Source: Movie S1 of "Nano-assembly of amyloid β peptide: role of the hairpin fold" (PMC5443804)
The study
The authors use synthetic Aβ(14–23) peptide, either as a linear monomer or as a hairpin (two copies joined by a YNGK turn), and ask how the hairpin fold affects amyloid assembly, using AFM, single-molecule fluorescence and simulations.

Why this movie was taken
It is an example recording from the tethered assay (TAPIN) for hairpin-monomer pairs. There are no cells. Unlabelled monomers are attached to a glass coverslip by flexible PEG tethers; hairpins labelled with Cy3 are in solution above. TIRF illumination (532 nm, 100x objective, pH 7.0, room temperature) excites dye close to the glass. The single panel shows Cy3 signal in orange; a localised burst is used as the readout of a labelled hairpin in a complex at the surface. Camera resolution is stated as 100 ms and original recordings as 2–3 min; the file has 201 frames, so it may be an excerpt. No scale bar or clock is visible.

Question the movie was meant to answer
Do labelled hairpins interact with the tethered monomers, and how long does each signal last?

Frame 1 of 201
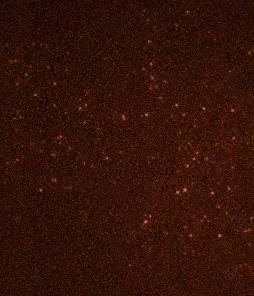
The system is a minimal model of the first step in amyloid assembly: one Aβ(14–23) strand meeting a hairpin made of two such strands. This segment carries the hydrophobic LVFFA core of Aβ, and in other amyloid work such strands pair through backbone hydrogen bonds and side-chain packing. Here the flexible PEG tether holds each unlabelled monomer at the glass but probably leaves it free to reorient, while Cy3-hairpins diffuse above. A free hairpin crosses the thin TIRF layer far faster than a 100 ms exposure and contributes only blur; one captured by a monomer stays put and appears as a spot. The experiment asks how often capture occurs and how long each complex survives.

Several dozen hairpin signals are already localised at the surface, as discrete, scattered points over a diffuse haze from free hairpins and camera noise. Labelled peptide is therefore present at the glass from the outset, and most of the surface carries no detectable hairpin. The spots differ in brightness, which could reflect uneven illumination, arrival partway through the exposure, or more than one dye. One frame cannot separate true hairpin–monomer complexes from hairpins stuck to the glass, nor give lifetimes; later disappearance could mean dissociation or Cy3 bleaching or blinking.

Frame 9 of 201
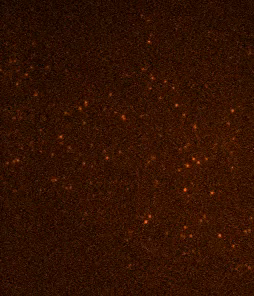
Hairpins are exchanging at the surface on the scale of single frames, while another group stays put: two kinds of signal lifetime are already apparent. Many signals hold the same positions through all the frames, including several of the brightest, so those hairpins are immobilised, either in complexes with tethered monomers or stuck to the glass. Others are brief. One member of a bright close pair drops out by the next frame, then returns faintly near the same place and fades again, which fits Cy3 blinking or a new hairpin binding the same site. One very bright signal lasts a single sampled frame, perhaps a fleeting contact or a small hairpin oligomer.

New arrivals also persist: a hairpin appears by frame 4 beside an existing cluster and is still there at frame 9. If each frame is one 100 ms exposure, this span is about 0.8 s, so the persistent signals have only a minimum lifetime. Arrivals support ongoing capture from solution, but losses still cannot separate dissociation from photophysics.

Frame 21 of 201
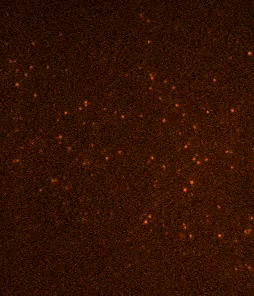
Hairpin signals are turning over one site at a time, with no obvious net gain or loss across the surface. One bright, isolated hairpin stays put through frame 15 and is gone by frame 17, and one member of the central cluster is lost between frames 17 and 19 while its neighbours remain. Such abrupt losses fit a single labelled hairpin leaving its partner or its Cy3 bleaching, rather than a multi-dye aggregate gradually dimming. In the study's own bleaching-test movie, all 21 spots bright at the start are still lit 200 frames later, so dissociation is the likelier cause here, provided the two recordings used similar light.

Another hairpin signal appears by frame 19 beside a long-lived bright one and is still there at frame 21. The two stay resolvable, so they probably mark separate capture sites, not a growing assembly. Near the edge of the field, one site is bright at frames 11 and 13, nearly dark at 15, and bright again at 21. Blinking or a second hairpin binding there could explain this, so a dark gap need not end a complex. Many signals persist throughout, at least about 1.2 s if each frame is one 100 ms exposure.

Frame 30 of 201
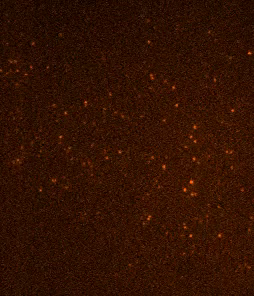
Hairpins are still being captured as others are lost, and signal lifetimes are clearly spread out. Two sites light up strongly at frame 25, close to persistent signals but resolved from them; one lasts a single frame and the other two, and neither shows at frames 24 or 27. As hairpins slowed enough to form sharp spots, they probably made weak contacts with a tethered monomer or the glass, though rapid Cy3 blinking or bleaching would look the same.

Other arrivals last longer. Two neighbouring signals, barely detectable at frame 27, are distinct at 29 and 30, and a site below the long-lived bright pair strengthens over the same period. The bright pair itself stays put throughout, so some hairpins are held firmly while others nearby turn over. Meanwhile, one member of the central trio is lost by frame 23 and another fades between 27 and 30. A tether probably reaches only tens of nanometres, so these resolved neighbours are separate sites, not one growing assembly.

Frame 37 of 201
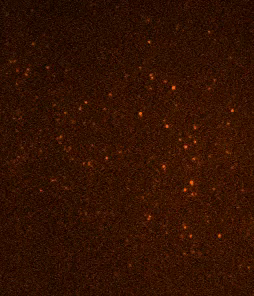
Hairpins keep landing on the surface, and some sites already carrying signal are getting brighter. The clearest new capture is to the left of the central trio: this site is dark through frame 33, bright by 35 and unchanged at 37. Its abrupt onset and fixed position fit a hairpin binding from solution, although Cy3 recovering from a dark state would look the same. Another strong signal appears nearby, faint at frame 36 and bright at 37, so its lifetime is still unknown.

One persistent site in the upper half brightens by frame 31 to roughly one and a half times its earlier level and stays bright, while a weak one below the trio strengthens by 36. A second hairpin may have joined within the same unresolved spot, either on the first complex or on a neighbouring tether; a change in dye height or emission could also explain it.

Losses continue too: the very bright hairpin signal near the edge of the field, steady since frame 21, is faint at frame 31 and gone by 32. One bright signal shows only at frames 34 and 35, about 0.2 s if each frame is 100 ms, matching the earlier fleeting contacts.

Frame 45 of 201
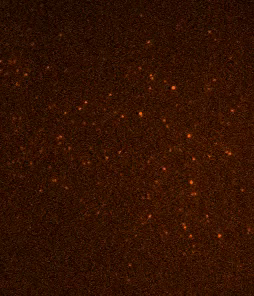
Hairpins continue to be captured and lost site by site, and one closely spaced pair now shows that neighbouring signals can switch independently. The strongest new capture lies above the long-lived central hairpin: its site is faint at frames 37 and 38, bright at 40 and still bright at 45, so it has lasted at least about 0.5 s if each frame is one 100 ms exposure. A hairpin just left of that central one stays bright through frame 44 and is gone at 45, while its neighbours persist, as expected for dissociation or bleaching of a single Cy3.

At the close pair, the bright upper signal vanishes by frame 38 and the one just below strengthens by 41. Two adjacent binding sites explain this better than one blinking hairpin. Another bright signal drops to a weaker level at 38 and stays weak; it may have held two dyes and lost one, though altered Cy3 emission is also possible.

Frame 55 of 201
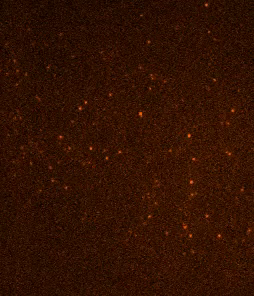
Some hairpin signals now begin and end within view, so their lifetimes can be bracketed rather than given only as minimums. Toward the right side, one signal is absent at frame 48, distinct from 49 through 54 and gone at 55: about 0.6 s if each frame is one 100 ms exposure, with a dark site before and after. Beside a long-lived hairpin right of centre, another signal is bright from 47 to 52 and weak by 55, but its site was already occupied before a short dim spell around frames 44 to 46. This is therefore either one flickering hairpin or a return to a used site, not a clean lifetime.

A very bright signal in the upper half is lost in stages: strong through frame 48, clearly weaker from 50 to 53, then gone at 55. This probably reflects two dyes lost in turn, either two hairpins at one site or two unresolved neighbours, though a change in Cy3 emission before release is possible.

Another hairpin, captured left of centre by frame 47, remains at 55. The most persistent signals hold their positions, so bleaching has not yet removed them.

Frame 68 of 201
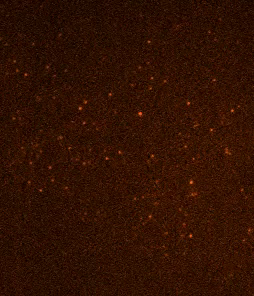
Several of the brighter, longer-held hairpin signals are now being lost, while new captures occur elsewhere. Right of centre, one strong signal weakens from about frame 59, is faint at 64, partly recovers at 66 and is gone by 68. That recovery argues against simple stepwise bleaching of two dyes; Cy3 blinking, movement of the complex on its tether or rebinding before final loss fits better. By contrast, a strong hairpin signal in the lower right, present since the first frame, holds through frame 66 and is absent from 67. It lasted at least about 6.6 s if each frame is 100 ms, and its end within one frame is expected for dissociation or bleaching of one Cy3.

Another site nearby fades at frame 57, is bright at 59, dims at 61 and is gone by 63, so brief dark gaps could split one binding event into two. Toward the left edge, a faint site strengthens by frame 59 and stays bright to 68, and a new hairpin appears above centre by 66. Capture therefore continues, and the brightest central hairpin remains immobilised.

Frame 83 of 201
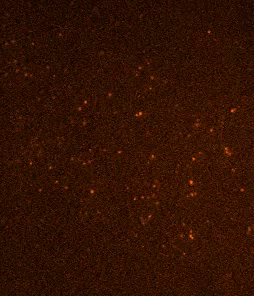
Hairpins keep being captured, several of them beside sites already holding one. Right of centre, a hairpin held since early in the recording dips at frame 68, recovers by 70 and stays. A neighbour just above it is visible from 73 to 78, and as it ends, at 79, a signal about twice as strong starts clearly farther to the side; it is weak by 83. One hairpin may have moved to a nearby tether, though the jump in brightness makes release and an independent capture at least as likely. Another signal joins the long-lived lower-right hairpin by 81 and remains at 83; a further one appears beside the bright central hairpin at 83. These stay resolvable, so they give no evidence of one growing assembly.

Meanwhile, the strong signal right of the central hairpin weakens by 71 and is gone by 78, and a long-held one above centre lasts through 81 before vanishing. Another is dark from 75 to 81 but back at 83, either through Cy3 blinking or a new hairpin at that site. An isolated capture left of centre, bright at 81 and 83, shows binding is not confined to occupied neighbourhoods.

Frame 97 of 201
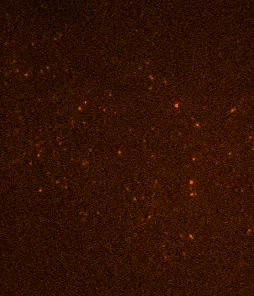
Losses of labelled hairpin now slightly outpace captures, and even a long-held signal is not permanent. The bright central hairpin noted earlier dims sharply at frame 90, recovers by 92, and is gone with its neighbour by 97. The transient dip suggests Cy3 blinking or motion on the tether; the final loss could be dissociation, bleaching or another dark period. A tight group near the right side holds through frame 90, fades at 92 and is gone by 95, while the companion of the lower-right hairpin drops out between 92 and 95, leaving its partner in place. The isolated capture left of centre was brief, gone by 88.

Capture still occurs: at 97 one of the brightest signals appears above and right of centre, where only a weak signal flickered from 88 to 92. This fits a hairpin binding an already used site, or its dye recovering. The strong right-of-centre hairpin stays fixed throughout, so the broad spread of lifetimes remains.

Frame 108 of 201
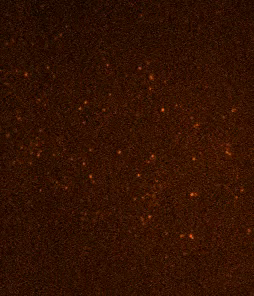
Firm immobilisation again proves finite: the strong right-of-centre hairpin, fixed through the previous interval, stays bright through frame 106 and is gone at 107. The signal just below it persists, so the loss is local and not a drop in illumination. The end within a single frame, with no stepwise dimming, fits dissociation or bleaching of one Cy3, or a dark period not yet over.

The very bright hairpin signal seen at 97 is weaker by 99 and then flickers at a lower level. A new one appears beside it at 98 and stays strong to 108, at least about 1 s if each frame is 100 ms. Both are visible at 98 and 99, which favours an independent capture over one hairpin hopping across.

Left of centre, another hairpin is captured at about 100 and remains at 108. Just below centre, a one-frame signal at 101 is followed almost at the same place by one that holds from 103, as if a first contact failed and a second lasted, though a blinking dye would look similar. The companion above the lower-right hairpin, lost earlier, stays dark; the neighbour distinct by 104 lies on another side, where a weak signal was already present. Captures roughly balance losses again.

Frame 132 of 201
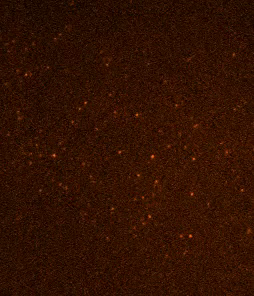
Labelled hairpins keep being captured and lost, and one strong event can now be timed at about 1.6 s if each frame is 100 ms: the hairpin that appeared above and right of centre at frame 98 keeps an even brightness through 113 and is gone by 114. A bright neighbour above it drops abruptly to a weak level at 117 and lingers there until about 129. Two hairpins or dyes lost in turn would explain that step, though changed Cy3 emission is possible. One hairpin below and left of centre holds through 128, then drops to a faint trace at 132.

New capture is clearest toward the left, where a hairpin signal starts at about 119 and remains to 132. Another signal left of it is very bright only at 112, probably a brief contact or a small oligomer.

The lower-right pairs show why lifetimes need care. In the upper one, the companion equals its partner at 120, then is gone by 124, while the partner stays. Above centre, a site is bright at 124, dark at 128 and bright again at 132, which fits Cy3 blinking or rebinding at the same tether.

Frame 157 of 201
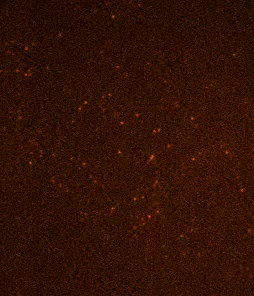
Several long-held hairpins are lost faster than new ones replace them, so the surface holds fewer bright signals by the end of this interval, roughly 32 against 40, and there is no build-up of labelled peptide. The hairpin captured toward the left at about frame 119 stays in place through 144 and is then gone. If this was one binding event and each frame is 100 ms, it lasted about 2.6 s. The long-lived lower-right hairpin, held since the first frame, ends at almost the same moment, last seen at 144 after about 14 s without a dark gap. Another strong one above it holds through 150 and is absent by 152. These local, abrupt losses fit separate dissociation events, with Cy3 bleaching the alternative.

Below centre, a hairpin strengthens by 140 and remains at 157, at least about 1.7 s. Above and right of centre, a faint signal at 149 is bright by 153 and has a resolved neighbour at 157, probably a second capture on an adjacent tether.

The central signal dims at 136, recovers by 145 and looks elongated at 157. Two barely separated hairpins would explain that shape, but it does not establish one larger assembly.

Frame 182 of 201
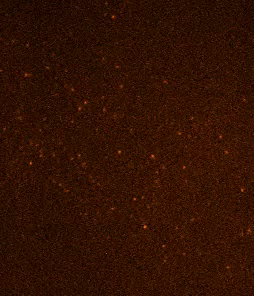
Hairpins still turn over one site at a time, and some captures last while others flash briefly. Two of the longest-held hairpins are now lost. Below centre, one that has been lit in every frame since the start holds through 176 and is gone at 177, about 17.6 s if each frame is 100 ms. A brighter one is captured just beside it at 174 and remains at 182. Both are resolved from 174 to 176, so this is probably a separate capture on a nearby tether, not growth of one complex or a hop.

Right of the central signal, another hairpin, present since the first frame with only a momentary dark gap at 151, stays fixed through 179 and is absent from 180, about 17.9 s. The adjacent pair seen above and right of centre at 157 is already gone by 161, so those captures were short or their dyes bleached.

The central signal fades by 165, flickers, and is bright and compact again from 174, which fits blinking or rebinding. Just below it, one very bright signal shows only at 169 and 170, no dimmer than the brightest signals held earlier for seconds, so brightness alone does not mark it as an oligomer.

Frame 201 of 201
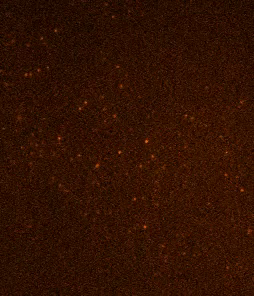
Labelled hairpins are still exchanging at the surface as the recording ends, with no net build-up and no clear sign of one growing assembly. The brightest new capture lies above and right of the central hairpin: its site is dark at frame 188, bright by 191 and unchanged at 201, at least about 1 s if each frame is 100 ms. The signal just below it stays bright to 191, vanishes at 195 and returns weakly by 198. Both are visible at 191, so this is probably an independent capture rather than a hop. Farther left, another hairpin is captured by 195 and stays.

Below centre, a site dark at 195 is bright again at 198, fitting Cy3 blinking or rebinding, while the bright hairpin captured by 174 is still fixed at 201, at least about 2.7 s.

Labelled hairpin is clearly held at the surface for very different times. Signals still present at the end give only minimum lifetimes, and proving that they are hairpin–monomer complexes would require a surface without tethered monomer.

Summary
Flexible PEG tethers hold unlabelled Aβ(14–23) monomers at the glass while Cy3-hairpins diffuse above. A hairpin gives a sharp signal only when immobilised in the thin TIRF layer, probably through strand pairing with a monomer, though sticking to glass looks the same. If each frame is 100 ms, the movie covers about 20 s.

About 60 bright hairpin signals were present at the start. Capture and loss continued site by site, and the number of bright signals roughly halved, to about 30, while the haze from free hairpin stayed level. Of 69 signals bright in the first five frames, 57% were still lit near frame 50 and 17% near the end. Some signals lasted one or two frames (25, 34–35, 112, 169–170). Others lasted about 0.6 s (49–54), 1.6 s (98–113) or 2.6 s (119–144). Three present from frame 1 ended abruptly after about 14 s (at 144), 17.6 s (at 176) and 17.9 s (at 179), and a few stayed lit throughout. Several sites flickered, fitting Cy3 blinking or rebinding. New captures often stayed resolved from neighbours, so no growing assembly was seen.

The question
Partly. Labelled hairpins are clearly captured at the tethered-monomer surface: new fixed signals appear at about frames 34, 98, 174 and 189, and abrupt losses show that most signals are finite. Durations range from 0.1 s to the whole movie, but signals present at frame 1 or 201 give only minimums. Bleaching is probably not the main limit: in the study's bleaching-test movie, all 21 spots bright at the start stay equally bright over 201 frames. That makes dissociation the likelier end of many signals here, but the test's sample, light level and frame rate are not stated. Blinking can still split one event into two. The movie does not prove hairpin–monomer pairing, because no surface without monomer is shown; the hairpin–hairpin movie, with a partner on the surface too, shows similar turnover. The timing rests on the stated camera resolution.

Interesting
1. A close pair left of centre is held almost continuously. One member is lit from frame 1 to 201 with only brief dips; the other is captured at about frame 7 and never goes dark, at least 19 s. This looks like very stable binding or firm sticking rather than repeated capture by one monomer. In other work Aβ(14–23) collects and grows on bare mica (PMC5372363), so surface contact is a real alternative. A surface with tethers but no peptide would test sticking.

2. The loss is uneven: bright signals on the right half fall from about 37 to 13, but on the left only from 23 to 18. Stronger light could bleach Cy3 faster on the right, where the haze is stronger, but the bleaching test argues against it, if its light was similar. Weaker or patchy holding on that side is possible; confidence is low. Varying laser power would help, since true dissociation should not depend on dose.

3. Brief signals can be very bright (112, 169–170), yet no brighter than the brightest hairpin signals held for seconds. They may be small oligomers touching weakly, or simply well-lit single hairpins; multiple dyes are unproven. Two bright signals lost in steps (48–55, 117–130) are better candidates for more than one dye. Bleaching-step counts and a concentration series would test this.

